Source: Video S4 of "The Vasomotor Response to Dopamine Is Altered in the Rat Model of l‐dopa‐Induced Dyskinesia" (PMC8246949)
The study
The authors study blood vessels in a rat model of Parkinson's disease and of the involuntary movements (dyskinesia) caused by l-dopa treatment. They look at new vessel growth and at how arterioles in striatal brain slices respond to dopamine.

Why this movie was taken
It belongs to the experiments on astrocyte calcium and arteriole diameter in slices from untreated juvenile rats (postnatal days 21-28), used because adult slices did not survive the dye loading. A live striatal slice is filmed by two-photon microscopy while dopamine is perfused (500 nM or 20 µM; which one, and when it starts in this clip, is not stated). Red is rhod-2, a calcium dye that is brighter when calcium is higher; green is isolectin B4, which labels the outer layer of the vessel basement membrane. The white arrow marks a perivascular astrocyte. Single panel; printed clock 00:00 to 04:57 (min:s), about 3 s per frame. Scale bar 50 µm.

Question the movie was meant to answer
When dopamine is applied, does calcium in the astrocyte change, does the width of the adjacent arteriole change, and how are the two related in time?

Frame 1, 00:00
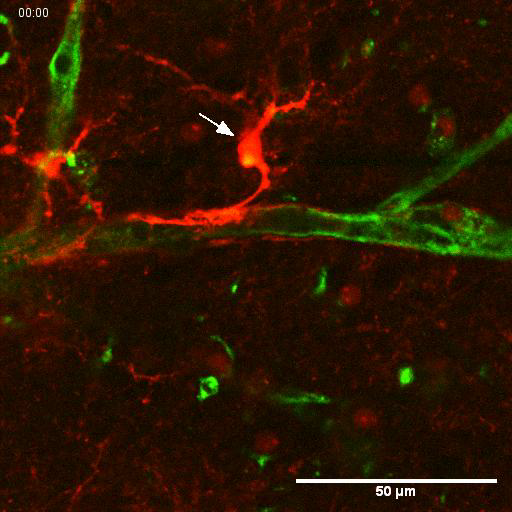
The system here is a gliovascular unit in the striatum: a small arteriole, the astrocytes that wrap it, and the surrounding neuropil. The arrowed astrocyte sends a curved process from its soma to the vessel, where it flattens into an endfoot running along the wall for roughly 30 µm. A second astrocyte contacts the vessel near another branch. Isolectin B4 outlines the basement membrane, giving two walls about 7 µm apart beside the endfoot; the scattered small profiles are probably capillaries cut across and microglia, which the lectin also binds.

In other preparations, a calcium rise in endfeet can release prostaglandins, epoxyeicosatrienoic acids or potassium that relax mural cells, or lead to 20-HETE, which constricts them. Dopamine could enter this pathway through astrocyte receptors, or act directly on the contractile cells. The order of calcium and diameter changes would help separate these routes, though timing alone would not prove cause.

For now the lumen is open along the vessel, with no obvious local pinch. The astrocyte's rhod-2 signal is strong in soma, process and endfoot, while rounded cells, probably neurons, are faint. Astrocytes load this dye preferentially (PMC3410924), so one frame cannot show whether calcium is already raised. The soma already sits at the top of the display range, so a further calcium rise there would be hidden; the endfoot and finer branches, only partly at that limit, are the better readout. I treat this as the reference state; whether dopamine has arrived is unknown.

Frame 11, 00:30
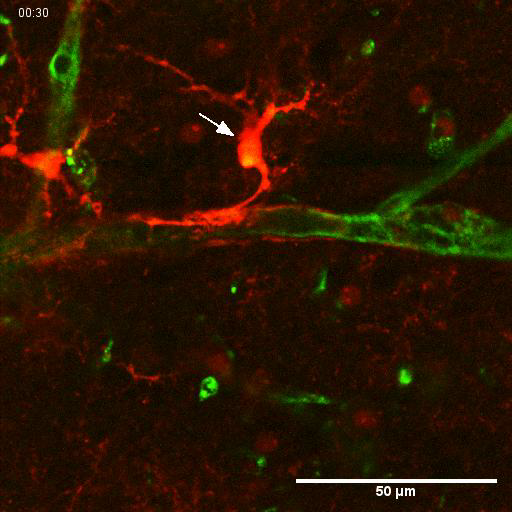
The gliovascular unit shows no dopamine-like response over these 30 s. The arrowed astrocyte keeps a similarly strong rhod-2 signal in its curved process, its endfoot loses only about 5%, and no wave travels between them; the soma is too bright on the display to reveal a modest rise. The arteriole beside it keeps its two walls about 7 µm apart. Neither calcium nor vessel tone has clearly responded, so there is no order of events to read yet. Either dopamine has not reached this depth of tissue, or the response is slower than this.

The second astrocyte, by the neighbouring branch, looks about 10% brighter in its soma, but its upper process and the endfoot-like sheet on the vessel each fade by more than a fifth. Over the same period the lectin-labelled basement membrane fades along the arteriole and at its junction, and a thin lectin-labelled arc in the neuropil loses nearly half its signal. The lectin does not sense calcium, so a slight focal shift, perhaps with bleaching, probably explains all of these better than a calcium rise in that cell. Small brightness or width changes therefore need caution.

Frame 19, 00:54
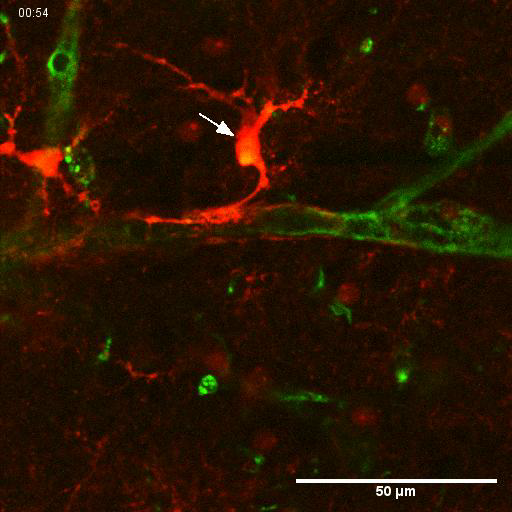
The gliovascular unit gives no calcium transient or vessel response by 54 s. The arrowed astrocyte's curved process keeps most of its rhod-2 signal and nothing runs toward the vessel, but its endfoot is slowly dimming, by about 15% since the start and more at its far end. The lectin on the adjacent arteriole wall fades at least as much, so a plane creeping away from the wall, with some bleaching, explains the dimming better than falling calcium. The two walls stay about 7 µm apart, so the mural cells have neither visibly contracted nor relaxed. The second astrocyte's soma is nearly steady while its upper process keeps fading, which fits a focal origin.

Below the arteriole, fine astrocyte-like processes show stronger rhod-2, probably because they come into the plane. A lectin-labelled profile, probably microglial, spreads from a faint spot into a bent, ruffled sheet between about 00:42 and 00:54. A straight profile less than 10 µm away barely changes, so real process movement may add to the shift in depth.

The vessel baseline is usable, but the endfoot's falling signal is not a flat calcium baseline, and neither shows whether dopamine has arrived.

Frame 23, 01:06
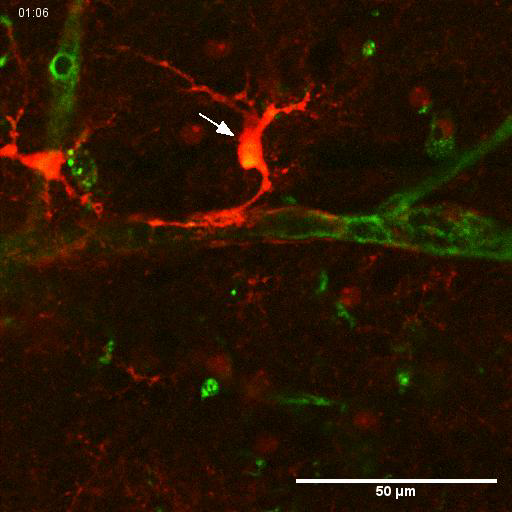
The gliovascular unit still shows no active response at 01:06. The arrowed astrocyte gives no calcium transient and its process is nearly level, while the endfoot continues its slow dimming, now about 20% below the start and about a third down at its far end. The lectin-labelled wall has lost about a third over the same time, so this shared fade is weak evidence for any calcium change. The arteriole's two walls beside the endfoot stay about 7 µm apart, which means mural-cell tone is holding without visible constriction or dilation. The second astrocyte's soma is unchanged.

The whole slice lurches sideways at 00:54 and slides back by a little under 1 µm, carrying astrocytes, neurons and vessel together, so this is not vasomotion. Where the branch joins, the basement membrane now outlines a clearer closed loop, possibly the envelope around a mural cell body. The bent, probably microglial profile below the vessel changes outline every few seconds while its straight neighbour holds its shape, so process movement is possible alongside a change in focal plane.

Vessel width now has a baseline of more than a minute; the endfoot's signal does not, because it is already drifting downward.

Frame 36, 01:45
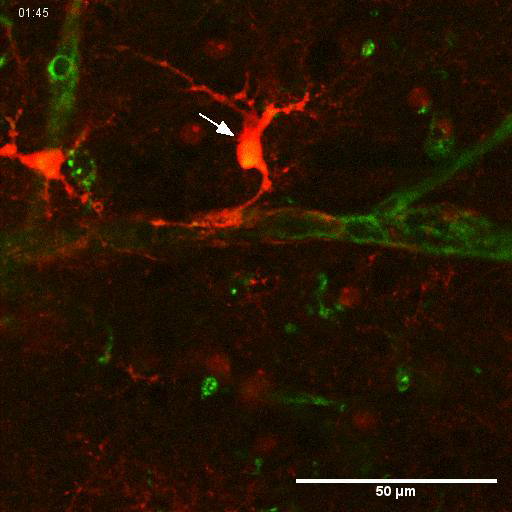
The gliovascular unit still shows no clear calcium or vascular response by 01:45. In the arrowed astrocyte, the soma's brightest zone is only slightly larger than at 01:06, having grown mainly in the first minute, and the trunk toward the upper left branches begins to fill in. The process dims slightly and the endfoot loses nearly a further fifth of its signal, and nothing travels toward the vessel, so I would not call this a calcium transient. Just beyond the endfoot the arteriole measures about 0.3-0.4 µm narrower than at the start, while farther along the vessel it is no narrower. Its lectin-labelled walls also fade and blur there, so an off-centre cut through the vessel is likelier than local constriction; mural-cell tone is probably unchanged.

Below the vessel, two separate lectin-labelled pieces become joined into one bent, branched profile between about 01:24 and 01:39. That shape favours a microglial cell over a capillary edge. Its outline changes within 6-9 s while the straight part of the same profile stays put, so the cell is probably moving its processes as well as being revealed by drift. In acute hippocampal slices microglial tips average about 2.4 µm per minute (PMC4634193), which would allow visible reshaping here.

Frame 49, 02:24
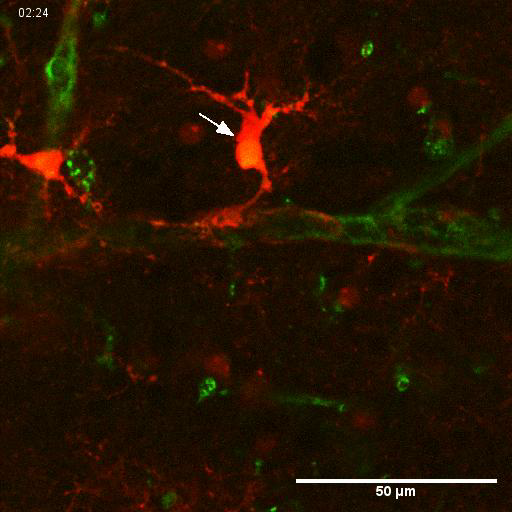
The gliovascular unit still gives no clear dopamine response by 02:24. The arrowed astrocyte's largest change is anatomical: the trunk joining its soma to the upper left branches brightens and fills in between 01:45 and 02:24, as the plane moves into that side of the cell. Its curved process weakens, and its endfoot continues the dimming that began in the first half minute, now a little over half its starting signal and thinner and more broken. A local fall in endfoot calcium is possible, but the lectin on the adjacent wall has fallen even further, so the plane probably now cuts a different level of this thin sheet, with some bleaching.

The arteriole's walls beside the endfoot remain about 7 µm apart. Farther along, toward the junction, they measure up to about 0.6 µm wider than at 01:45; without a matching change by the endfoot, this does not look like a coordinated dilation.

On the neighbouring branch, a ring of basement membrane opens into a longer outline along the vessel. This suits a pericyte body sectioned at another depth, although the cell type is not marked. The microglia-like profile below the arteriole separates into pieces again and another lectin-labelled profile appears under the endfoot; drift and process movement could both contribute. Both soma and endfoot are imperfect calcium readouts here, the soma because it is clipped and the endfoot because it drifts.

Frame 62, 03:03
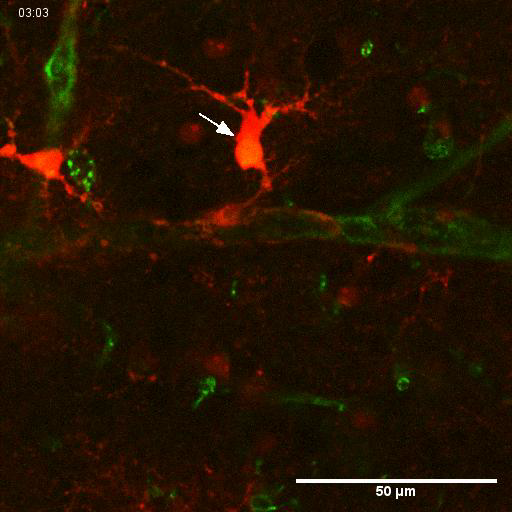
The gliovascular unit still shows no clear dopamine response by 03:03. In the arrowed astrocyte the brightest rhod-2 zone of the soma again spreads slightly, but the curved process dims and thins from about 02:42, and the endfoot becomes a smoother, more diffuse patch. A calcium signal travelling from soma to vessel should brighten the process and endfoot, so this opposite trend fits the optical plane moving toward the soma's thicker middle and away from the process better than it fits a transient. A small, slow somatic rise cannot be excluded, especially in a cell this bright.

The arteriole's walls remain about 7 µm apart just beyond the endfoot, so mural cells show no clear constriction or dilation. Directly beneath the endfoot the lower wall is too faint for a reliable width.

Small lectin-labelled profiles, probably microglial processes, appear among the astrocyte's upper branches, while the one below the endfoot fades. Some process movement is possible at this pace, but similar changes across the slice again favour drift in depth.

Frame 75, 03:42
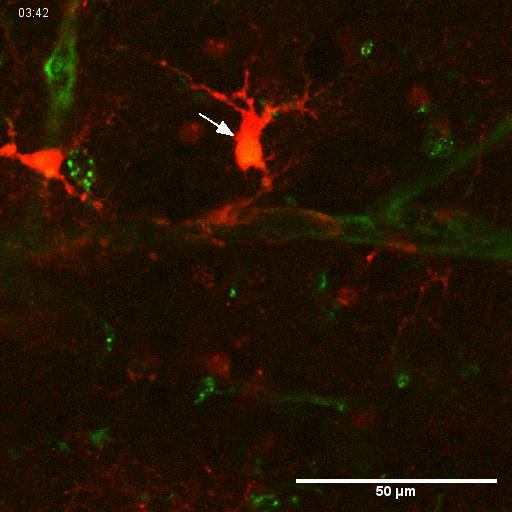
The gliovascular unit still shows no clear vascular response by 03:42, and the arrowed astrocyte's soma has stopped spreading. Its brightest part now fills the trunk toward the upper left branches, but its total extent is level or slightly smaller than at 03:03, and the second astrocyte's soma stays steady, with no sharp transient or travelling wave. The earlier spread therefore looks more like the plane moving through the cell than a calcium rise, although a clipped soma could hide one.

The base of the endfoot changes more. From about 03:24 the thin curved process gives way to a broader, streaked sheet fanning onto the vessel, and its brightness does not climb above the earlier level. This probably shows the process flaring into the endfoot at another depth, which weakens the idea that its earlier dimming was a local calcium fall.

The arteriole's walls stay about 7 µm apart, so mural-cell tone appears unchanged, and the likely pericyte outline on the neighbouring branch persists. In the neuropil well below the vessel, a thin lectin-labelled arc about 7 µm wide appears at 03:27 and folds into a compact, ragged profile by 03:42, changing shape at every 3 s step. Surrounding lectin-labelled structures hardly change, so this is probably a microglial cell moving its membrane, with drift adding little.

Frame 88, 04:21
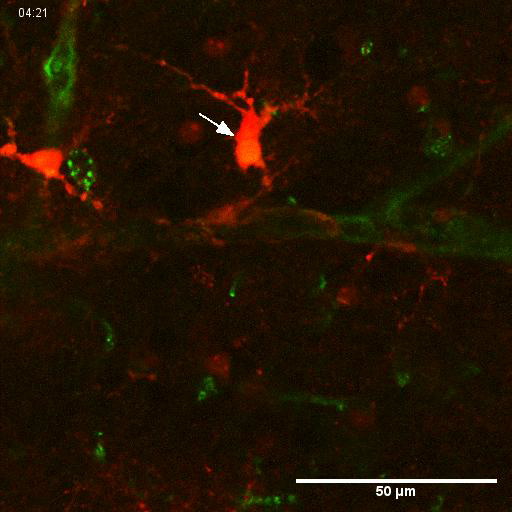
The gliovascular unit still gives no clear vascular response by 04:21, and the arrowed astrocyte's rhod-2 signal, if anything, eases. The brightest zone of its soma draws back toward the vessel-facing half, the upper right branches thin and the endfoot dims slightly. These changes are gradual, with no transient or wave between compartments. A small calcium decline is possible, but the arteriole's lectin-labelled walls fade too, so slow depth drift, perhaps with some bleaching, is likelier.

The arteriole's walls remain about 7 µm apart just beyond the endfoot, which suggests mural cells are holding their tone.

The clearer activity is in lectin-labelled cells, probably microglia. The ragged profile deep in the neuropil draws in its fringes and becomes a compact body with a separate bright spot by about 04:00, its main mass ending about 4 µm farther from the vessel. The slice moves sideways by less than 0.2 µm meanwhile and nearby lectin-labelled structures keep their shape, so the cell itself is probably moving. A second profile, below the endfoot, extends a faint, short process from its bright spot; movement is likely there too, though a change in depth is not excluded.

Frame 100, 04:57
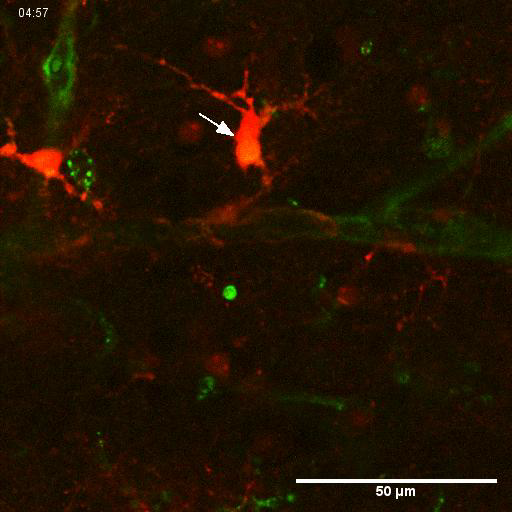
The gliovascular unit ends the clip without a clear calcium or diameter response. The arrowed astrocyte's soma and process stay close to their 04:21 level, its endfoot and upper right branch fade a little further, and the arteriole's walls remain about 7 µm apart. There is thus no calcium-to-tone sequence to read; a small somatic rise could be hidden because the soma is at the display limit.

The active element is instead the probable microglial profile below the endfoot. Its short process brightens and draws in from about 04:30, swells by 04:45 and becomes a bright, nearly round body about 3.5 µm across by 04:51. Its total lectin signal rises roughly eightfold within half a minute while neighbouring profiles change little, so drift alone is a poor explanation. In other brain preparations, microglial processes form bulbous tips or engulf debris within minutes; either could gather lectin-labelled membrane here. A process turned end-on remains possible, and no link to dopamine is shown.

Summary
The system is a striatal gliovascular unit: an astrocyte extends a process to an arteriole and spreads an endfoot on its wall. In other preparations, endfoot calcium can release messengers that relax or constrict mural cells, while dopamine can also act on those cells directly.

Here, neither route was visibly engaged. The arteriole beside the endfoot stayed about 7 µm wide throughout. The arrowed astrocyte's endfoot dimmed steadily from the first half minute, to about 80% by 01:06, just over half by 02:24 and about 36% at the end. The lectin on the same wall, which does not report calcium, fell at least as far, so slow depth drift with some bleaching probably explains most of the fade. The soma's brightest part spread early, its trunk to the upper left branches filled in mainly from 01:45 to 03:03, and its extent then eased. A broader sheet replaced the thin process after about 03:24. No transient or wave linked these compartments.

The clearest activity was in lectin-labelled cells, probably microglia. One reshaped from 00:42 to about 01:45, another folded from an arc into a compact body at 03:27-04:09, and a third became a round body at 04:30-04:51.

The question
The movie does not answer the question clearly. From 00:00 to 04:57 the arrowed astrocyte shows no calcium transient and the arteriole neither clearly constricts nor dilates. Width by the endfoot dipped by about 0.4 µm near 01:45 and returned, while a stretch toward the junction widened by up to about 0.8 µm near 02:24; these opposite, local shifts, with walls fading, look like a changing section, so a true change of about 0.5-1 µm could be missed. The soma sits at the display limit, so a rise there would be hidden, and the endfoot's fall cannot be separated from drift. With no response pair, timing cannot be ordered. In olfactory-bulb slices, 10 µM dopamine raised calcium in 1 of 41 astrocytes and 30 µM in about 42% (PMC6971274), so a silent astrocyte at either dose used here would not be surprising if the striatum is similar. Dopamine dose and onset are unknown, so this is not evidence that dopamine has no effect.

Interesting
1. Lectin-labelled cells change shape within seconds: an arc deep in the neuropil folds into a compact body (03:27-04:09), and a process below the endfoot becomes a bright, round body about 3.5 µm across (04:30-04:57). Nearby lectin-labelled structures barely change, so real movement is likely; microglial ruffling, a bulbous tip or a phagocytic cup are candidates, and a process turned end-on is not excluded for the second. Z-stacks of fluorescently labelled microglia, with and without dopamine, would test this.

2. A cell beside the second astrocyte's soma shows lectin-labelled puncta around a dark centre, clearest from 02:24. This could be a microglial cell or perivascular macrophage holding lectin in endosomes or lysosomes. Confidence is low to moderate. Iba1, CD206 and LAMP1 staining would distinguish these.

3. A rhod-2-labelled rim curves across the arteriole just beyond the endfoot, clear from 02:24 and still present at 04:57. It may mark the edge of an endfoot or a dye-loaded mural cell. The rim is clear, the identity uncertain. Aquaporin-4 and smooth muscle actin staining after imaging would tell them apart.

